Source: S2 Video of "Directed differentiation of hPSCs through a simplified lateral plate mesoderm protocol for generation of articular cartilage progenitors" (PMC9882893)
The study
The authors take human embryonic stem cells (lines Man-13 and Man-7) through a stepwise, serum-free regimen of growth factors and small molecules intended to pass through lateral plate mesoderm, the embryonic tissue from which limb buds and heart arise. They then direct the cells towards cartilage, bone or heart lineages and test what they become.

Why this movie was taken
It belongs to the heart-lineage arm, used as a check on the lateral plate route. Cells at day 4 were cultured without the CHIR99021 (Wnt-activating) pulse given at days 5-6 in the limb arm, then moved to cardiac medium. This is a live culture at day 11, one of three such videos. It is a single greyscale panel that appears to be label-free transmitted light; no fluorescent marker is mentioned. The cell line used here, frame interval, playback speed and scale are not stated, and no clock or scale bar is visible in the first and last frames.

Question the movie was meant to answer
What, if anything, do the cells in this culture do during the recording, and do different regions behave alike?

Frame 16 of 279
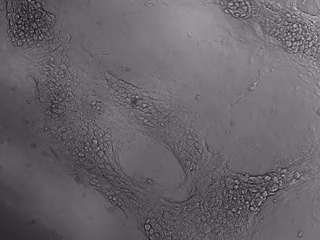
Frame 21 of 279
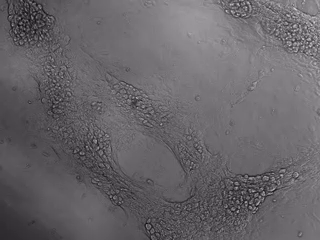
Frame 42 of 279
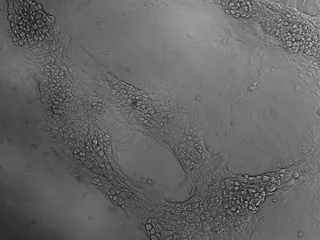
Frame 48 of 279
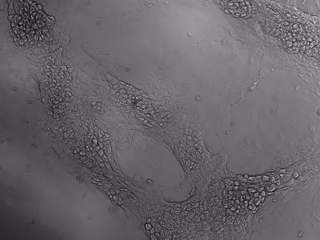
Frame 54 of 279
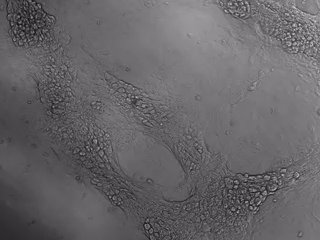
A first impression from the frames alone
Visibly separate mounds lead every partly caught beat, and the network follows in a fixed order across an apparently still gap. Seen: at frame 16 the far mounds move while the network is at rest. In beats caught partway (near 63, 121, 195, 217, 252) the far mound is ahead, then the cord between the gaps, then the arm, with the upper left mound last. The far mounds also relax first. The slender strand in the gap shows no matching movement. Known: cardiomyocytes can be coupled electrically through gap junctions, and non-muscle cells can carry excitation slowly. Inference: a pacing region lies nearer the far mounds, and excitation reaches the network through thin non-contractile tissue or tissue outside the field. Transmission of force through the strand is unlikely. The repeated order and shared rhythm argue against free-running separate pacemakers.

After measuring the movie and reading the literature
Separate heart-cell mounds lead clearly only once
In this dish of young human heart cells, mounds across a bare gap clearly contract before the main network in only the first of the three beats caught at the right moment to tell; in the other two, part of the network contracts at the same time as the mounds, although all parts keep beating one to one.

The claim that the far mounds lead every beat did not hold: of the three starts sampled well enough to order the far mounds against the nearest network tissue, they led in one. The tests that would show cause, calcium or voltage mapping and a wider field, cannot be run on this movie.

The first reader's striking frame is real. At frame 16 the mounds across the gap have reached about 73% of full contraction while all six measured network regions are at rest. This is the one clear far-first start. The file holds 54 true exposures, about four per beat, so most starts fall between exposures. At frames 195 and 216 the lower-right mound, on the network side, is as contracted as the far mound (79 against 74%, 88 against 89%), while the cord between the gaps is at -1 and 18% and the upper-left mound at zero. The first reader compared the far mounds only with these later regions. Local shortening was used because the bottom bridge and arm are dragged by neighbours before they contract.

Within the network the beat spreads from lower right and bottom, through the cord and arm, to the left cord and upper-left mound. Both sides beat one to one in 14 of 14 beats.

A model of all beats puts the far mounds ahead in beats 1 to 3 and the network level or slightly ahead in 11 of 11 later beats, with intervals shortening from about 4.3 to 3.6 exposures at the same point. But beats 2 and 3 rest on earlier relaxation of the far mounds. When contraction duration is allowed to vary, only beat 2 remains well separated in the fit, although a model with one constant lag still fits worse. A change after the initial pause is therefore likely, seen once; its timing over three beats is not established.

Two coupled regions able to start beats, with a changing lead, would explain this. One distant source with a longer delay after the pause would too. Both tissues reach the frame edge, so nothing shows that excitation crosses the visible gap. The strand does not move with the beat, which argues against pulling but says nothing about current. Capture, codec and aliasing artefacts do not explain the ordering.

In S3 two small separate clusters precede the main mass in 16 of 16 beats, while a third is less regular. S1 cannot be tested.

The paper says only that day 11 clusters beat asynchronously; Figs 1 and 5, both supplementary figures, S1 Data and the Methods add nothing on timing. Shifts of beat origin linked to long intervals are known in mouse cultures. This is a modest case of a known behaviour.

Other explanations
(1) One out-of-field pacemaker throughout, with a longer path or slower conduction to the network after the pause: about 30%. For: rhythm shared, internal order unchanged. Against: longer rest normally shortens delay (established knowledge), but not tested here.
(2) Constant offset, with early far contractions simply shorter: about 8%. For: beats 2-3 rest on relaxation. Against: frame 16 is an onset, not a relaxation; fit worse (152.5 against 116.4).
(3) The first reader's reading, far mounds leading every beat in one fixed order across the gap: about 5%. Against: frames 195 and 216, 2 of 3 sampled starts. For: displacement-based lag and consistently earlier far relaxation, which a shorter far contraction explains (1.70-1.85 against 1.88-2.17).
(4) Independent pacemakers that only look locked: about 9%. For: early offset changes; three intervals of far and net differ in beats 1-4. Against: offset within 0.16 exposure for 11 beats while intervals vary together from about 3.1 to 3.9.
(5) Sampling, aliasing or capture artefact: about 3%. Irregular capture cannot reorder two regions in one exposure. S1 and S3 have the same hold pattern and no start-up pause. Aliasing to a faster beat would reverse time; folded rises (0.01-0.09) are sharper than falls (0.14-0.41), as in real contraction. Early regions lie at top right and bottom, late at top left, unlike a rolling readout.
(6) Pull through the strand: under 3%; no beat-locked motion and far contraction at frame 16 moves nothing in the network.

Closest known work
NEAREST: PMC9541716 (opened, passages read). Murine cardiomyocyte cultures on electrode arrays: the origin of excitation shifts abruptly, long intervals go with larger shifts, and another region takes over when the primary slows. Same: altered order near longer intervals. Differs: mouse, electrical recording, no visibly separate human mounds.
PMC3123623 (opened, passages): cardiomyocytes joined by fibroblasts synchronise with delays of 0.67-11 ms, more with more fibroblasts. Differs: designed single-cell chip.
PMC13405318 (opened, passages): label-free video of rat clusters, subgroups with small peak offsets. Differs: rat; no change of offset in what I read.
PMC8178324 (opened, passages): synchronised intervals in mouse and hES-derived clusters; no order between separate mounds in what I read.
PMC4710702 (opened, passages): regional calcium synchrony within iPSC clusters.
LEFT AS NEW: only the particular case, separate mounds in a human lateral-plate culture seen by plain video, with one apparent change of offset.

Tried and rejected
My first wording, that the far mounds lead the first three beats, was narrowed: only beat 1 has a direct start, and freeing the durations weakens beats 1 and 3 in the fit. Also withdrawn: a 1-in-364 chance figure, because it was post hoc and beat lags share one model. A single-period fold failed (residual 0.31-0.43). Displacement misleads because the bottom bridge and arm are pulled by neighbours, so areal strain was used. Flow-free image projection reads only 12% in the lower-right mound at frame 195, against 79% strain; this goes against my reading taken alone, but raw rms change there is 21.7 against 4-5 at rest, so the tissue has moved. FarB and the east tip of the lower-right mound were too noisy. A check gave no output and was replaced by a check. Exposure 32 flow is corrupt in the background and was left out of the fits. Flow principal components in S3 were noisy; image signals were used.

